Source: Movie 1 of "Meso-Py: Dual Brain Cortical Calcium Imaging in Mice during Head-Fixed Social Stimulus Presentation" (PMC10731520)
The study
The authors build a low-cost Raspberry Pi widefield imaging system and record dorsal cortex activity in two awake, head-fixed male mice at once, with one mouse on a motorised rail and the other stationary. They vary the distance between snouts (14 cm apart, or 6-12 mm when together).

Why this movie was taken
It shows example data around the onset of the interaction phase. Both mice are tTA-GCaMP6s (calcium sensor in cortical neurons), imaged through the skull under a coverslip. Top: processed calcium images of the left and right mouse, two hemispheres each, masked; colour is ΔF/F0 from -0.20 (dark purple) to 0.20 (yellow). The uniform dark purple outside the masks is background. Bottom: infrared behaviour video from below; the file label suggests left is stationary and right is moving. The printed clock runs from 104.1 to 173.4 s, about 0.14 s per distinct frame. No scale bar; the brain camera field is about 10.2 mm wide. Whether the maps are blood-volume corrected is unsure.

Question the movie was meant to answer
How do cortical calcium signals and visible movements in each mouse behave as the distance between the mice changes, and is there any relation between the two animals?

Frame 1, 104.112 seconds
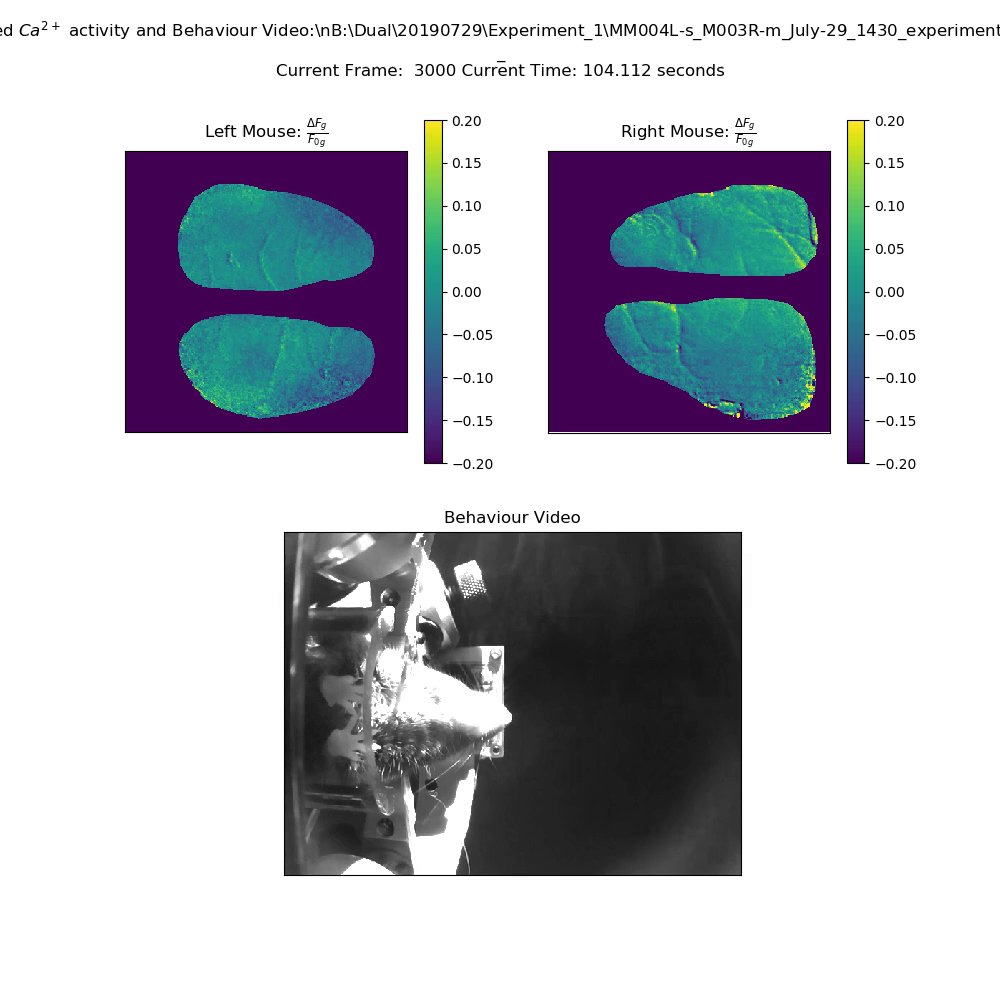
Two awake, head-fixed mice each expose the dorsal cortex of both hemispheres through the intact skull. Their cortical neurons carry GCaMP6s, which brightens when spiking and synaptic input raise intracellular calcium, so each pixel sums many cells and their processes, including neuropil. The sensor decays over hundreds of milliseconds or more, so the maps show population activity rather than single spikes. In head-fixed mice generally, whisking, licking and limb movements recruit sensorimotor areas and often much of the cortex, so a partner's arrival could act through whisker touch, smell, sound or sight, or indirectly through arousal and movement. The experiment tests this by bringing the snouts from 14 cm to within whisker reach.

At this moment the mice are still apart: only the stationary mouse is in view, its snout facing empty space and its forepaws visible behind the head. Both cortices sit near baseline, without a strong focal or hemisphere-wide event. The stationary mouse's cortex is slightly higher toward one end and lower toward the tapered, probably frontal end, while its partner's is close to zero or slightly positive. The partner's sharp lines follow blood vessels and its extremes hug the mask edge, so they probably reflect haemodynamics or slight brain motion rather than neuronal firing. One still cannot show whether either mouse is moving.

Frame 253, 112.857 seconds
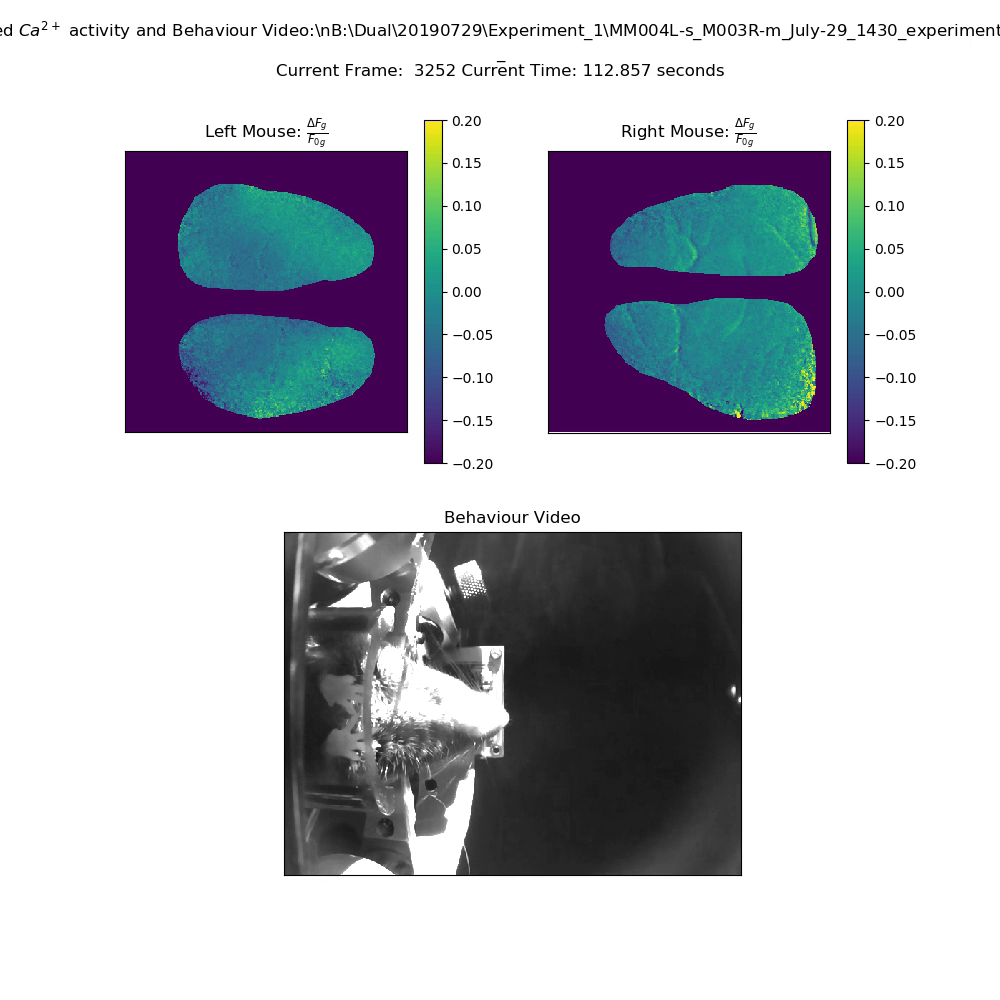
The stationary mouse makes its first cortical responses of the movie during small twitches of its own, before the partner can be seen. Its facial fur and whiskers move in two bursts, at 106.5-106.8 s and 107.2-107.3 s, while the paws keep their posture. Both hemispheres rise weakly with the first burst; with the second, a compact posterior-medial patch appears in each and peaks at about 7% near 107.4 s. This site probably includes retrosplenial and medial visual cortex. Brief whisks with a whole-body twitch are known to mark arousal shifts in mice, and sounds can trigger them (PMC13326863), so rail noise or spontaneous arousal are both candidates.

After a broad low near 108.5 s, frontal and lateral cortex rises in both hemispheres by 109.9 s, while posterior-medial cortex stays low. The whiskers and face are then at their stillest, which argues against whisking as the driver; unseen sniffing, licking or spontaneous resting activity remain possible. The rise then partly fades, leaving frontal above posterior cortex.

The partner's cortex fluctuates too, with rises near 106.6, 108.1 and 109.5 s, the last strongest posteriorly, then declines. The two animals overlap at 106.6 and 109.5 s but not near 108.5 s, so coupling is not established. A bright spot, probably the partner's leading part or holder, enters view by about 111.3 s and advances by 112.9 s, still far beyond whisker reach.

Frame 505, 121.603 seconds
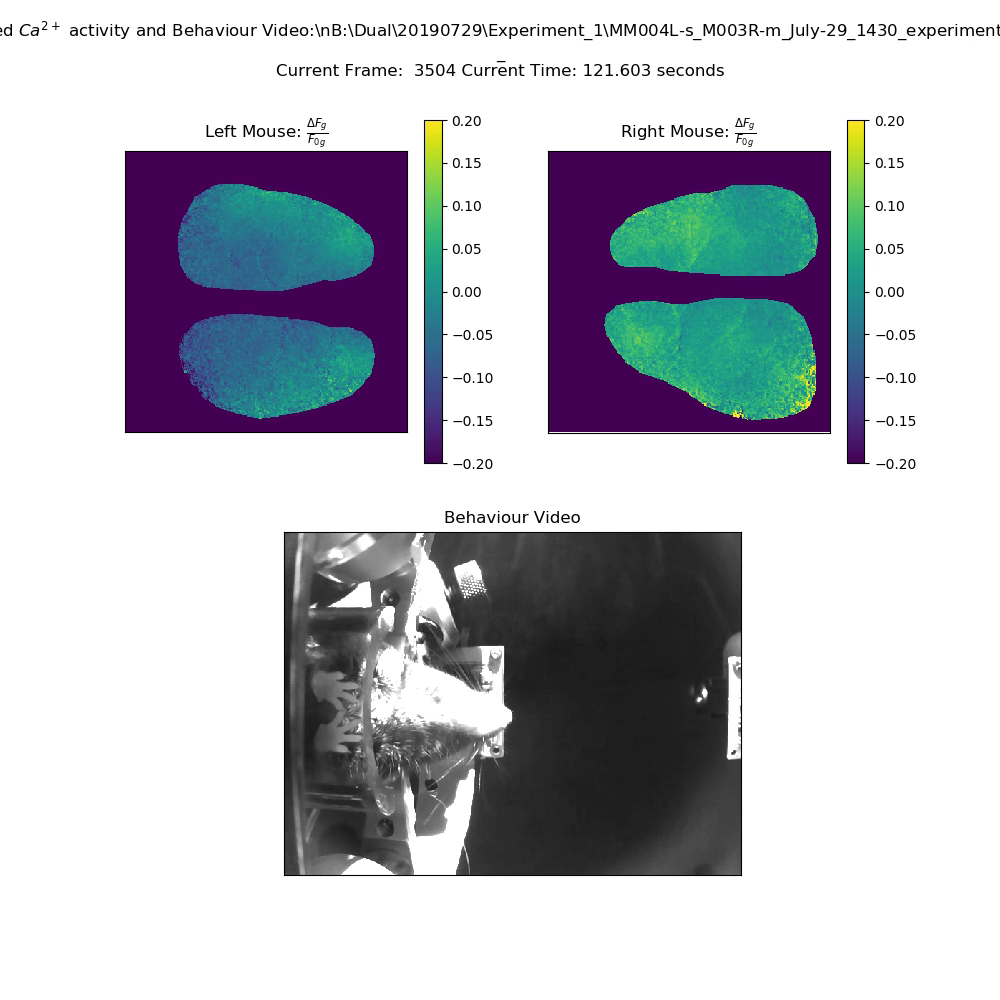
The stationary mouse's cortex activates twice with its own movements while the partner is far out of touch range. At 116.05 s its whiskers sweep forward ahead of the snout and its facial fur shifts, with the cortex still low. One frame later, at 116.2 s, both hemispheres jump, first along vessels running from the midline; filled central, posterior and lateral areas then stay modestly active until about 117.2 s, while the forepaw digits spread. The movement therefore comes first, and limb and whisker feedback plus arousal could explain the filled activity. The vessel lines point to brain shift or altered blood volume. A second twitch at 118.3-118.6 s brings another bilateral rise, which is gone by 119.2 s.

The partner's cortex follows a different course until about 120 s: it shows no comparable jump at 116.2 s, and its posterior end rises near 119.4 s while the stationary mouse falls. From about 120.9 s, however, the partner's frontal cortex rises in both hemispheres, and the stationary mouse's frontal and lateral cortex rises weakly at about the same time while its posterior-medial cortex sinks. The whiskers of the stationary mouse shift slightly then, so orofacial activity is possible; the partner's body is hidden. Shared rail noise or chance could explain this overlap. A mounting plate now follows the bright spot, supporting its identity as part of the approaching assembly.

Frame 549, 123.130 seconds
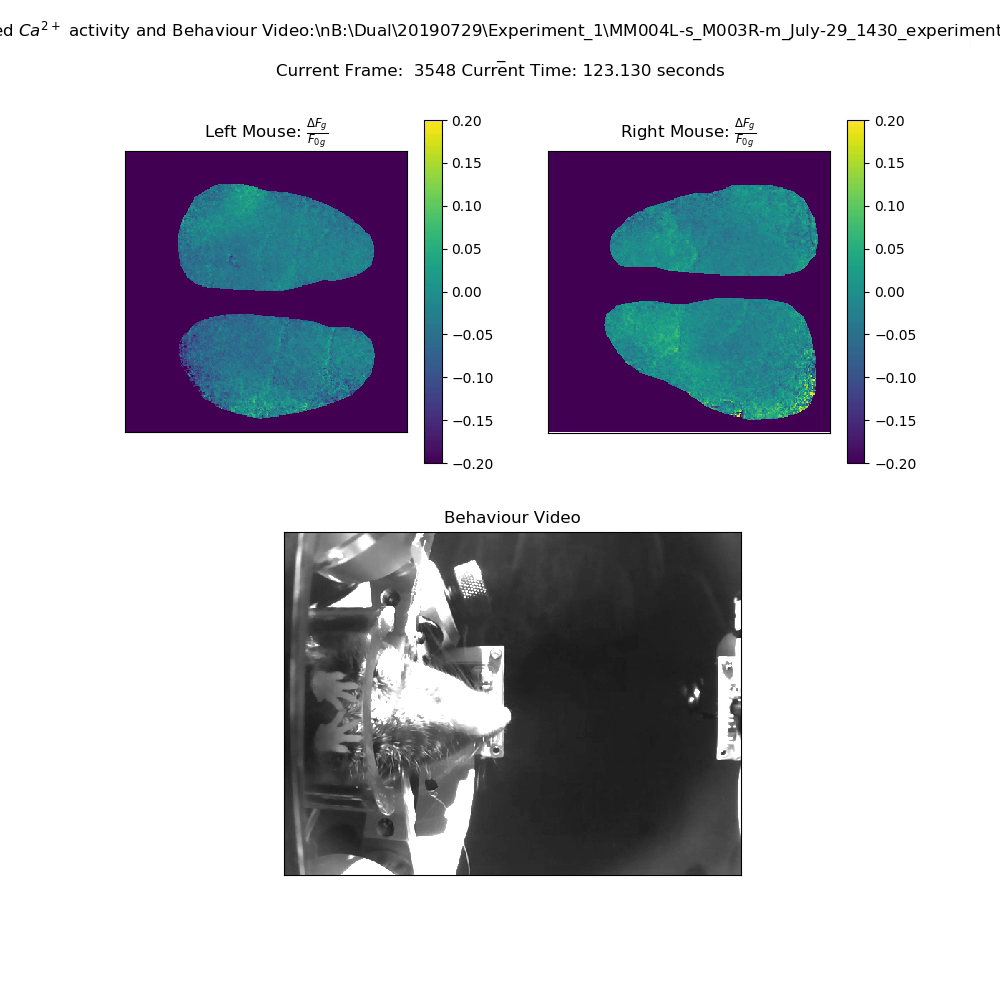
The partner's cortex gives brief, repeated frontal activation rather than one sustained response to transport. Its bilateral frontal signal is high until about 121.9 s, fades across both hemispheres within roughly half a second, then returns more weakly by 123.1 s. Decay of GCaMP6s after neurons quieten could produce a fall at this speed. Repeated bouts of whisking or postural adjustment could explain the pattern, but the partner's body is still hidden.

The stationary mouse's activity moves elsewhere: its frontal elevation fades, while a posterior-lateral patch strengthens from about 122.4 s in one hemisphere, with a weaker counterpart in the other. This patch probably lies in whisker somatosensory or nearby auditory cortex, so self-generated whisking or rail noise are candidates. Its whiskers seem to shift, but at about 0.14 s per frame whisk cycles cannot be followed; its forepaws stay still, making a large forelimb movement unlikely. The partner's assembly advances only slightly, with snout contact still impossible, and the two cortices again follow different patterns.

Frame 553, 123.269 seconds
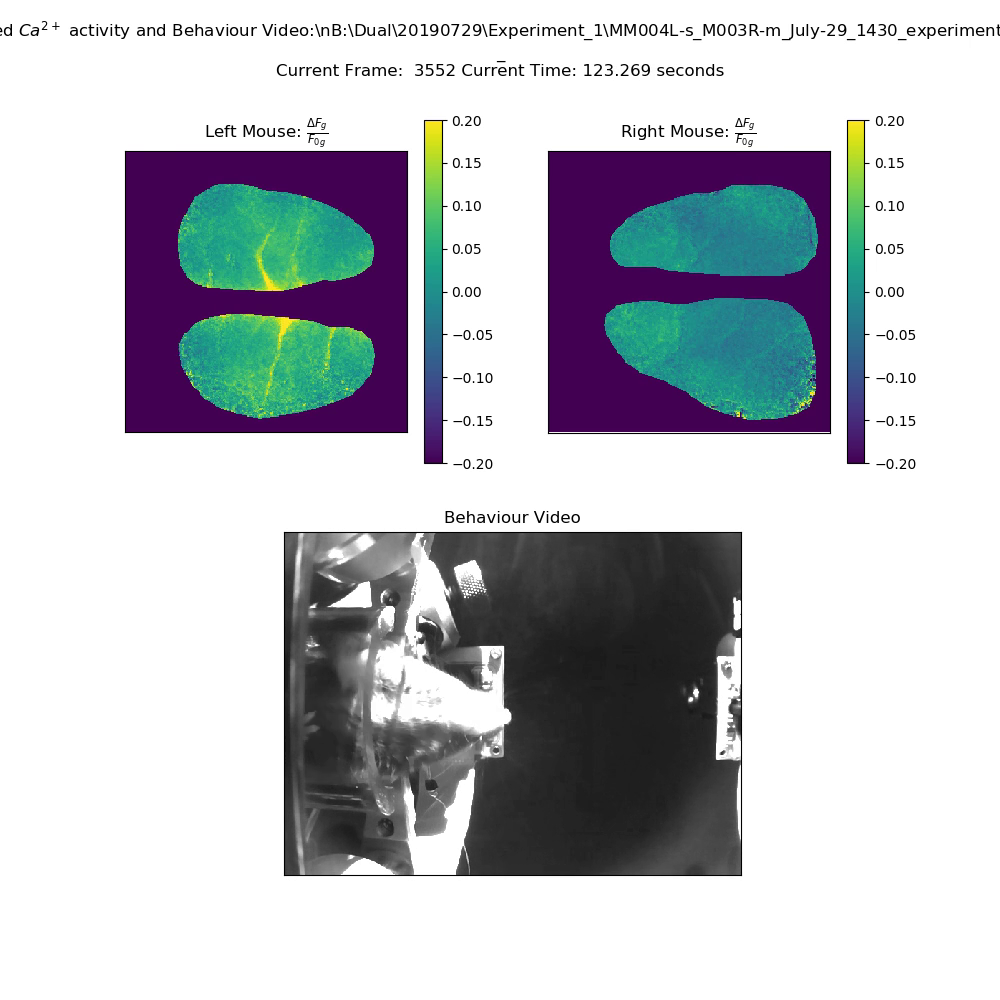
The stationary mouse abruptly starts a vigorous movement: both forepaws leave their resting place behind the head, leaving only faint digit-like traces farther back, and the fur of its face and neck smears while the fixed snout tip stays put. Within the same 0.14 s, its cortical signal jumps across both hemispheres, replacing the posterior-lateral patch.

Movement commonly recruits widespread cortex in head-fixed mice, and GCaMP6s can begin rising this fast, so motor, sensory feedback and arousal-related activity may contribute. However, the strongest increases trace vessels running laterally from the midline, which neuronal firing would not produce. An ordinary blood-flow response to neural activity would also be slower. Straining probably shifts the brain slightly or briefly empties surface veins, reducing light absorption, so the jump cannot be read as purely neuronal.

The partner's cortex shows no matching jump; its central and posterior areas dip slightly while frontal cortex stays relatively high. With its assembly still distant, touch did not trigger this movement.

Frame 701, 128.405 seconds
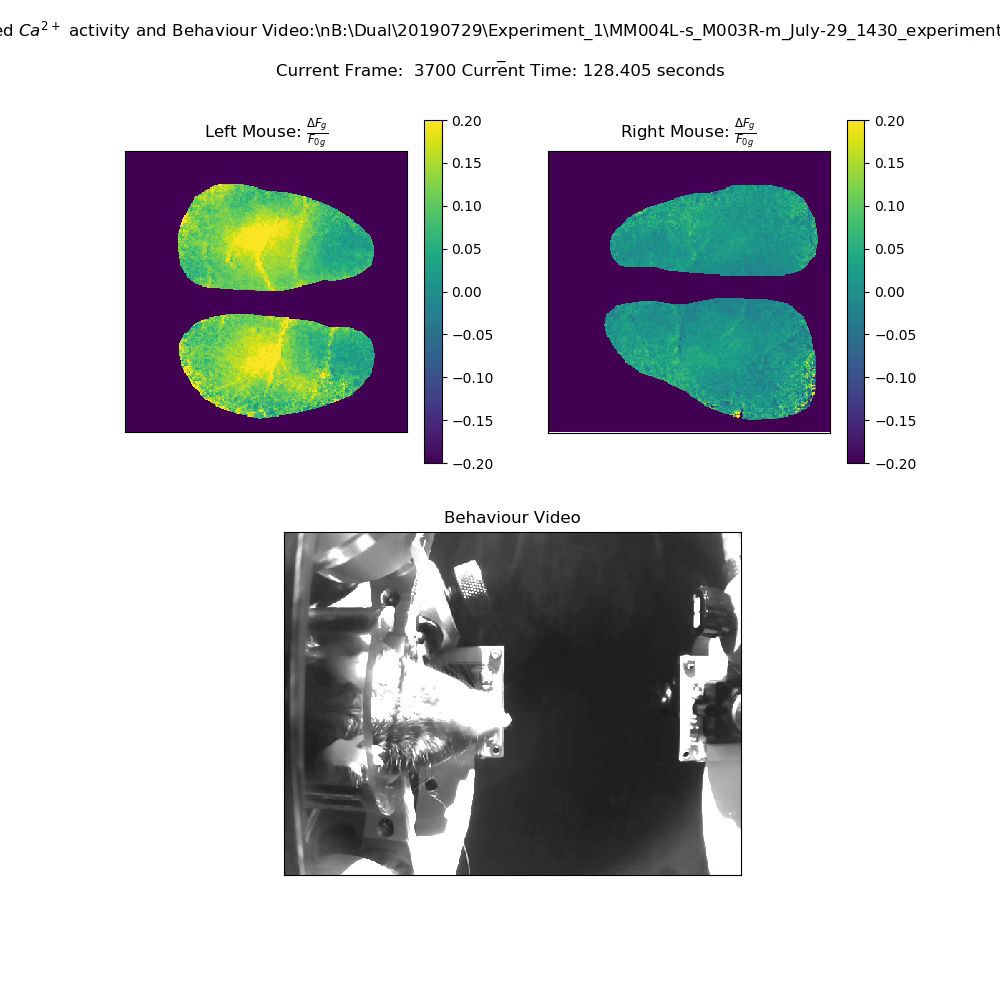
The stationary mouse goes through two movement-linked cortical activations separated by a short quiet spell. During the first, its forepaws land splayed, one reaches forward again near 123.8 s, and both are quiet by 124.1 s, but whiskers still flick ahead of the snout at 124.5 s and facial fur keeps moving until about 125 s. Both hemispheres meanwhile hold a broad central-to-posterior activation rather than mainly vessel-shaped lines, peaking at about 15% near 123.7 s. Neurons probably fired during the movement, and GCaMP6s calcium signals outlast it. The activation falls to about 5% by 124.9 s and is near baseline by 126 s.

The second begins with the whiskers and face. At 126.9 s whiskers sweep ahead of the snout and the fur shifts, and from the same moment posterior and central cortex rises in both hemispheres to about 5%. The paw changes posture by 127.2-127.4 s and swings clear of its resting place at 128.0 s, when the cortex jumps, again with bright vessels. By 128.4 s the central patches are strong, probably including limb and trunk sensorimotor cortex, while the frontal poles remain lower. The weak early rise therefore accompanies whisking and postural movement; it is not clearly activity that precedes movement.

The partner's cortex only fluctuates weakly near baseline, including a small rise near 128.1 s. It is closer but beyond touch, so these activations track the stationary mouse's own movement better than any strong shared signal.

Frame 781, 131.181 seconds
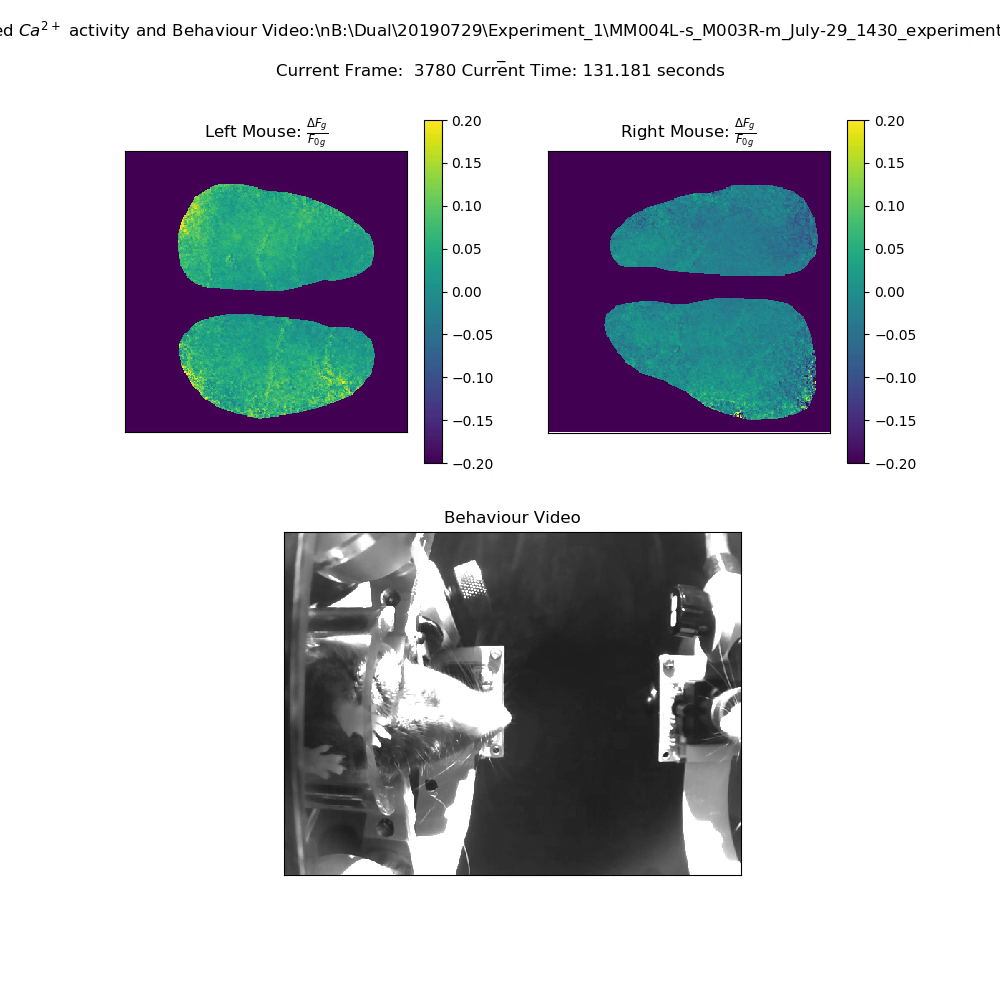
The stationary mouse's second movement bout drives its strongest cortical activation so far, which then collapses. While its forepaws blur between 128.4 and 129.4 s, the signal spreads from the central patches through posterior cortex of both hemispheres, reaching the top of the scale; the frontal poles rise less. Whiskers repeatedly sweep ahead of the snout as well, so limb, trunk and whisker feedback plus arousal probably combine. Filled, bilateral areas favour a large neuronal contribution, although blood-volume changes may add to it.

Both paws are splayed and fairly still from about 129.8 s, and the activation begins to contract toward the central patches. A last vigorous sweep brings one paw onto the head at 130.5 s, while the cortex is still strongly active and shows a small bump. Only after that does the signal fall quickly, to a modest level by 131.2 s, with both paws and whiskers quiet. This order fits neurons quietening once movement stops, followed by GCaMP6s decay.

The partner's central cortex rises weakly in both hemispheres near 129.4 and again near 130.1 s, to about 6%, then falls below baseline. These small rises coincide with its neighbour's bout, but they are far smaller and their cause is hidden, since only the partner's snout is entering view. The snouts remain out of touch range.

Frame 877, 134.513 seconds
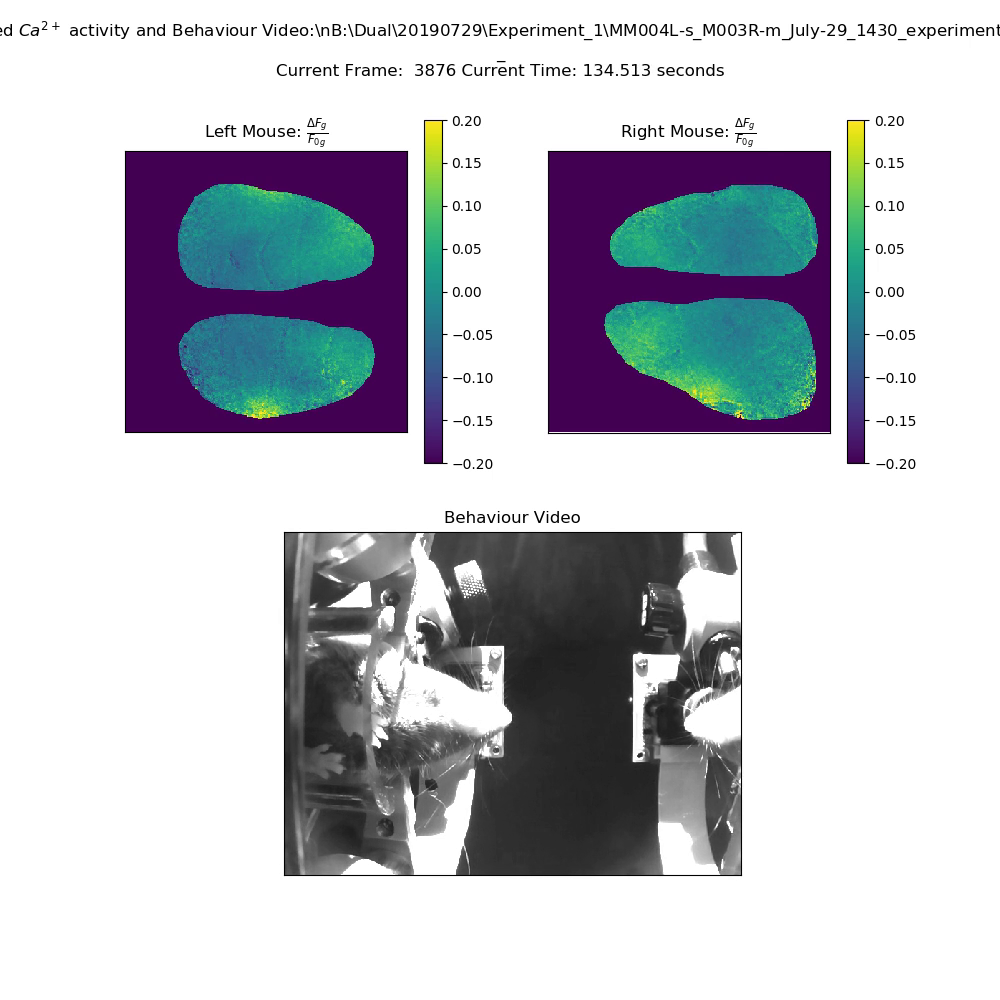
The stationary mouse's movement-linked activation has given way to a frontal and lateral pattern while its body is quiet. Central cortex sinks to about baseline or just below by 132.1-132.4 s, and posterior-medial cortex falls further by 134.5 s, with the forepaws still; limb and trunk areas have probably quietened, although a blood-volume rise after the burst could deepen the dip. A mid-lateral patch builds in one hemisphere, with a weaker counterpart by 134.5 s. With the frontal elevation, this fits face somatosensory and orofacial motor cortex. Its whiskers stay swept back beside the face and move far less than during its movement bouts, so vigorous whisking is unlikely to be the driver; sniffing, licking or spontaneous resting activity cannot be seen or excluded.

The partner's snout and spread whiskers are now in view. Its frontal and lateral cortex rises near 133.4 s, fades by 134.0 s, then returns more strongly at 134.5 s, mainly in one hemisphere. Its whiskers remain sharply visible, again giving no sign of a large whisking bout, though its transport makes small movements hard to judge.

Both mice now show similar patterns, unlike their earlier mismatch. Smell, sight, rail noise or independent resting activity could each explain this; no whiskers visibly bridge the gap, and one match does not establish coupling.

